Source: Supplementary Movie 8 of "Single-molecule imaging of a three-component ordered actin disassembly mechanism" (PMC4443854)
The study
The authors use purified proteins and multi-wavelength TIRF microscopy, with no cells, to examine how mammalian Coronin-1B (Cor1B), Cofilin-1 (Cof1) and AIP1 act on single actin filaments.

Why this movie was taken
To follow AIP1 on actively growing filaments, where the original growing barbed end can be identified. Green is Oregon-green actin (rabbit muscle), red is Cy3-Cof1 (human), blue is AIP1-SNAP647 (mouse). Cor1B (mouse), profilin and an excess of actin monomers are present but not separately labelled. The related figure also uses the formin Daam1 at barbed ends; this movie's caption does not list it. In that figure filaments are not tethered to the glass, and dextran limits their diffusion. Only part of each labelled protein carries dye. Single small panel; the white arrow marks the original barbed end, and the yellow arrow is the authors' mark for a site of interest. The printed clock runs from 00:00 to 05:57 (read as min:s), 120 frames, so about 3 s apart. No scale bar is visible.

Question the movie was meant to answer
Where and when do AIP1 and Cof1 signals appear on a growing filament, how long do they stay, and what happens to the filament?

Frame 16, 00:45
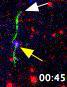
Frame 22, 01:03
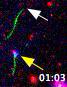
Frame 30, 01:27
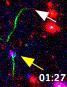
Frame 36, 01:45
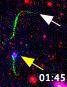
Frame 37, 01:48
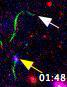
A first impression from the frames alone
AIP1 occupies the severed barbed end for at least 330 s while Cof1 signal fluctuates. Seen: both proteins appear by 00:27. AIP1 is still at this fragment end at 05:57, while Cof1 repeatedly dims and returns (weak at 02:15, clear at 02:21 and 02:30, weak near 04:33, visible again at 05:06 and 05:15). The end does not elongate. Known: Cof1 and AIP1 together limit regrowth in other work. Inference: AIP1 may be the stable part of the cap while Cof1 exchanges beneath it. The returns argue against simple bleaching, but few dyes and motion in the TIRF depth remain alternatives.

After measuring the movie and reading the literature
AIP1 stays on a cut actin end
On the one marked cut filament end in this movie, AIP1 stays for about five minutes, as the paper reports, and Cofilin signal stays with it; the apparent blinking of Cofilin is no more frequent than in other dim spots, so it does not show Cofilin leaving and returning.

The tests that would settle Cofilin exchange (raw traces at many ends, a colour chase, a bleaching control, cuts without Cor1B) cannot be run here. What follows rests on one marked end.

A cut in a growing actin filament makes a new barbed end that should regrow in excess monomer. Here AIP1 and Cof1 appear together at 00:27, the filament parts by about 01:00, and AIP1 remains on the tip of the older fragment in 111 of 111 frames, with no monotonic trend. It travels with the tip until about frame 80. Green ends at the spot; a faint speck beyond it is separated by a dark gap. This part stands. AIP1 as the cause of the growth block is untested: a second severed end, with no clear AIP1, does not visibly regrow either, though only 30% of AIP1 is labelled.

The reading that Cof1 leaves and returns is not supported. Red stays above background in 111/111 frames. Dips occur in 9/111 frames, nearly all one frame long; two other dim red spots dip in 17 and 15 of 111, and a bright one in 0. The 04:33 dip coincides with the lowest late AIP1 reading, and late red and blue vary together (r=0.37, p=0.018), one of the reader's own refutation conditions. Against my reading: red scatter (24) exceeds both a constant synthetic spot (10-11) and the static spots (10-20); whole-movie red-blue coupling is weak (0.08); and red does not follow fragment actin. Photon noise and motion between colours may explain this, but that is inference.

One lasting change is real in the pixels: Cof1 signal steps from 102 to 71 at about frame 92 while AIP1 falls only about 4%. Two other dim red spots also fade and one bright spot barely does, so bleaching of a Cy3 dye is at least as likely as Cof1 loss.

In Movie 5, 2 of 17 AIP1 tracks sit at filament ends, but the whole filament is Cof1-coated, so they do not test exchange.

The paper reports the main fact: AIP1 dwells 137.4 s on severed ends with Cor1B, citing this movie; about a fifth of events exceed 300 s in Fig. 6d; 2/48 severed ends grow. Supplementary Fig. 5 shows separate Cof1 images to 70 s but no trace. A review says all three proteins stay at or near these ends. My searches found no Cof1 time course at a capped end. The persistence is known; exchange remains unsupported.

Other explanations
1) Cof1 exchanges beneath stable AIP1 (the reader's reading). For: excess scatter, weak whole-movie red-blue coupling, 200 nM Cy3-Cof1 in solution. Against: no sustained off-state in 111 frames, dips as common elsewhere, the 04:33 dip shared with AIP1. About 10%. Exchange faster than 3 s, or among the 70% unlabelled Cof1, is untestable here.
2) One-step loss of Cof1, or bleaching of one Cy3 dye, at about frame 92. For: flat before and after, blue nearly steady. For bleaching: 2 other dim red spots also fall over the same windows (67 to 27, 53 to 37), while 1 bright spot barely does (159 to 152). Explains the step, not the flicker. Bleaching is somewhat more likely than true loss (inference).
3) Depth/focus common mode. For: late r=0.37-0.48. Against: no relation to fragment actin, steady bright reference. A contributor; about 10% as the main cause.
4) AIP1 stuck to glass. For: immobile after frame 80; Movie 5 has a blue spot staying frames 215-439 with little actin. Against: about 20 px of travel with the tip before. Under 5% for the whole interval; glass contact after frame 80 not excluded.
5) Far-red bleed-through. Blue-only spots exist (frame 55: blue 129, red 10; frame 115: blue 140, red -2). Rejected.

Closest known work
PMC4443854 (source, opened): nearest. Same protein, same end, same long stay, same growth block. Left over: only the Cof1 time course at one capped end.
PMC10638096 (2023 review, passages opened): says all three proteins remain at or near new barbed ends and block growth; no exchange claim in the passages read.
PMC2654150 (passages opened): AIP1 speckles in cells as caps on cofilin-made ends; in cells, dissociating faster than capping protein.
PMC5505869 (opening of abstract only): ADF/cofilin and barbed ends.

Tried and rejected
My earlier 'slow dimming' was wrong: trends are flat within frames 10-90 (rho -0.06) and 91-120 (rho 0.03), with one step. My earlier 'stable reference spot' was one of three persistent red spots; the two dim ones fade. Also rejected: far-red bleed-through; depth as sole cause; frame-to-frame motion as the cause of dips (r=0.10, p=0.29); background change as the cause of the step; regrowth past the cap. Allowing a 3-px red offset leaves one dip (frame 99) under 40% of the median. The constant synthetic spot gave less scatter than seen but omits photon noise.

